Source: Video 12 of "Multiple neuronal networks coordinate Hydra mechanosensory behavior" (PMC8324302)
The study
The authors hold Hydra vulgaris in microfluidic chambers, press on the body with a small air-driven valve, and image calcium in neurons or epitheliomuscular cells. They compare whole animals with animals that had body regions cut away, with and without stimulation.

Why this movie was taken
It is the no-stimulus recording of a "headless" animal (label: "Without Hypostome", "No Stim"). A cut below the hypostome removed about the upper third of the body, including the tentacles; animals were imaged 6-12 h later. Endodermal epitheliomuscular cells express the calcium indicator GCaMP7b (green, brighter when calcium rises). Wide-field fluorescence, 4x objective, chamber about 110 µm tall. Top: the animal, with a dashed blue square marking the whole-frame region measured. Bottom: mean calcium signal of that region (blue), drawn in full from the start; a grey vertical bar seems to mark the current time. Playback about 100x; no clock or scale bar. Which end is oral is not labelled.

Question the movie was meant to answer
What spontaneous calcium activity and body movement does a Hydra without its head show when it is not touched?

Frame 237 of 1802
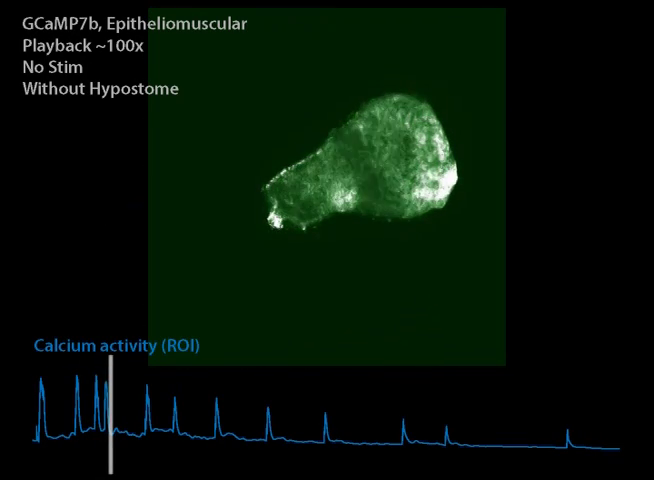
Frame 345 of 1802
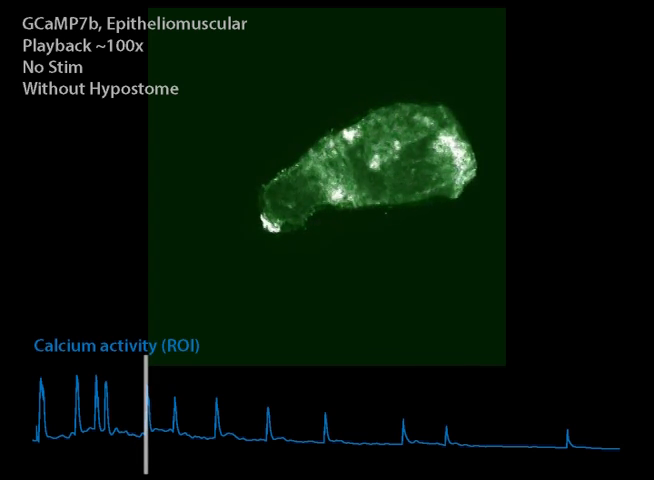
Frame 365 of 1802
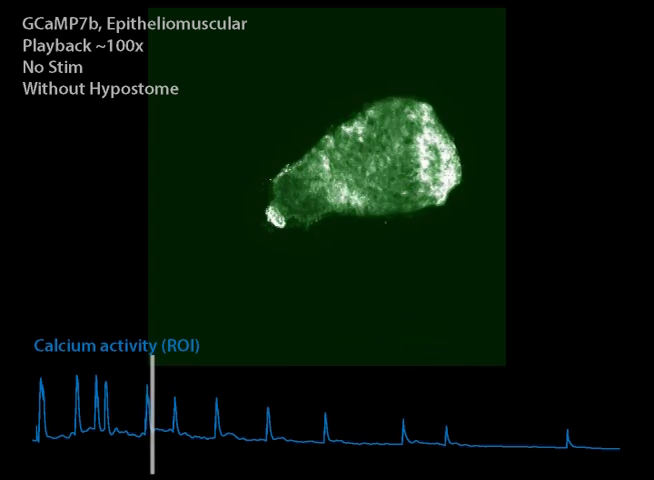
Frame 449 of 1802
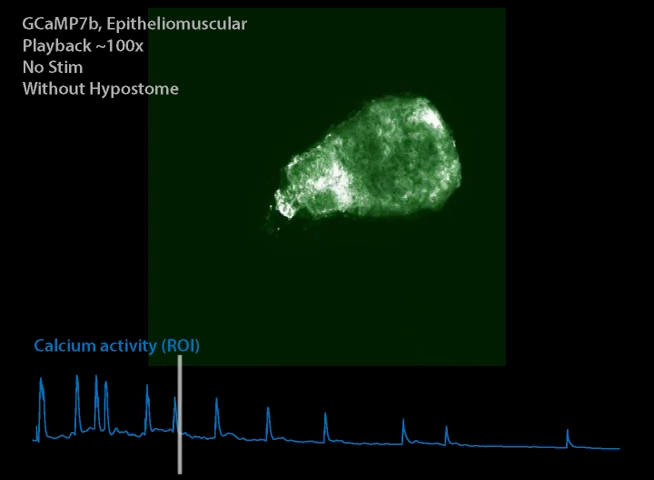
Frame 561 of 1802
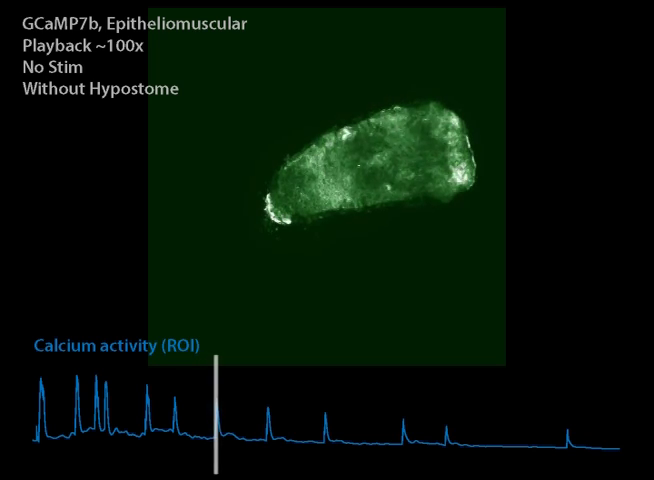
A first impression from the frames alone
Burst territory shrinks from both ends until only a central block of endoderm is recruited. The early bursts fill nearly the whole animal, including the far broad end (notes, bursts 2-5). At frame 566 GCaMP7b still reaches the far end in patches, but the tip lobe stays unsaturated. At 721 the signal stops at a ragged front, at 1281 it ends partway along the body, and at 1646 a saturated central block is flanked by a dim far end and a dim lobe. The notes treat the two ends separately, but together they look like a burst domain closing in from both poles. If the pacemaker lies near the foot, it is odd that tissue next to the presumed foot is excluded while the middle fires fully. Progressive loss of gap-junction coupling or nerve supply at the ends is an inference. Local firing in far-end corners argues against dead muscle there.

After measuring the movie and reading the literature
Contraction signal withdraws from injured ends of Hydra
In this headless Hydra the body-wide calcium flash that goes with each contraction gradually stops reaching both ends, and the paper's other cut animals lose it at their cut ends too while the one intact animal does not, which points to injured tissue failing during the long recording.

What cannot be tested comes first: the movies hold no viability dye, dye coupling, nerve label or light control, and the display saturates. Cause and mechanism are therefore inferred.

When a Hydra contracts, calcium rises across its muscle-like epithelium. The reader saw this flash retreat from both ends of a headless animal. Across 12 bursts that is confirmed. The saturated share of the body falls from 0.82 to 0.40, and the span shrinks at every threshold tried, for example from 0.02-0.98 of body length to 0.15-0.82. Far-end peak falls 203 to 59 and tip peak 165 to 44, while the middle stays above 200. The decline is not smooth: the first burst was itself incomplete at the far end, and bursts 565 and 1645 partly recover.

The reader's single domain closing from both poles is better read as separate losses at injured ends. A cut end loses signal in 4 of 4 animals cut across the axis. The second headless animal loses its cut end (191 to 23) but keeps its foot (175 to 166). The footless animal loses its aboral cut end and keeps its oral profile. The body-column animal, cut at both ends, ends with bursts only in the centre, although its outermost bins were weak from the start and its centre also faded. In the one intact animal the axial profile hardly changes over 53 events. The bisected animal was uninformative. Each condition is one animal, except headless with two, and stimulation differed.

Why is the uncut foot tip lost here, in 1 of 2 headless animals? A bright plug leaves it as the burst at 197 subsides and grows into a granular lobe. Tip filling drops in bursts after 225. Bursts still start just beside the lobe, so exclusion of tissue near the presumed pacemaker has an ordinary candidate explanation, resting on one event.

At the cut end both headless animals are first bright, then dim. Against simple death, the main animal's far end began to drop out before visible breakage and fluctuated locally until about frame 900. Uncoupling as a stage of damage remains open. Distance from the pacemaker could contribute.

The source Methods name the likely background: this line dissociates after about 30 minutes, cut animals more so, with phototoxicity suspected. The figures opened use whole-frame averages and do not map burst extent. What is left as new is the map, and a caution: falling whole-frame amplitude in long recordings of cut animals mixes bleaching with lost tissue.

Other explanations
1. Loss of gap-junction coupling or nerve drive in otherwise healthy end tissue, about 15%. For: local far-end activity while bursts reach it only partly; graded ragged front. Against: tip rupture, falling rest at the cut end, link to cut ends of either polarity. As a step within damage it is not excluded. Untested.
2. Bleaching or display scaling, about 4%. For: printed trace fades while the panel does not; heavy saturation. Against: uniform scaling cannot change an end-to-middle ratio; intact profile is stable; spans shrink at four thresholds. Non-uniform bleaching is not directly tested.
3. Loss of endodermal cells or indicator alone, about 7%. For: far-end rest falls to 20. Against: tip rest does not fall (19 -> 29-55), yet its burst response does.
4. Fatigue, refractoriness or distance from the pacemaker, about 4%. For: far end bright before bursts 197-437; the lost cut end is the one far from the presumed pacemaker in the headless and footless animals; in the body column bursts persist in the centre. Against: later bursts follow long quiet intervals; in the main animal the tip beside the start zone is also lost.

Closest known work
Nearest: PMC8324302 (source; opened): same recordings and a stated dissociation and phototoxicity problem. Left as new: the end-by-end map showing that bursts drop out at cut or ruptured ends, and that whole-frame amplitude hides it.
PMC7452734 (opened by passages): intact Hydra, contractions activate the entire musculature synchronously; no cut animals in the passages read.
PMC3882753 (opened by passages): epithelial coupling and innexin-2 peduncle pacemaker; blocking lowers contraction number; burst extent not mapped in the passages read.
PMC11925399 (opened by passages): regenerating fragments rupture at high-strain sites with debris expulsion, like the tip here; no burst drop-out in the passages read.
Not opened, abstract only: PMC8049744 (apoptosis at Hydra wounds), PMC11432632 and PMC10598858 (calcium-driven uncoupling, not Hydra). Szymanski and Yuste 2019 was not found in the searches and not read.

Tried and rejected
Saturation threshold as cause: rejected, four thresholds agree. Bleaching or scaling alone: rejected. A fixed two-pole rule: rejected, since the second headless animal keeps its foot end. 'Always the oral end': rejected, since the footless animal loses its aboral cut end. Speck count as damage index: weak; main 0-1 (49-401) to 8-20 (501 on), but the intact movie scores 2-27, perhaps from tentacles. Dead muscle from the start: rejected by full early bursts. Bisected animal: low signal and turning; no end trend read from it.

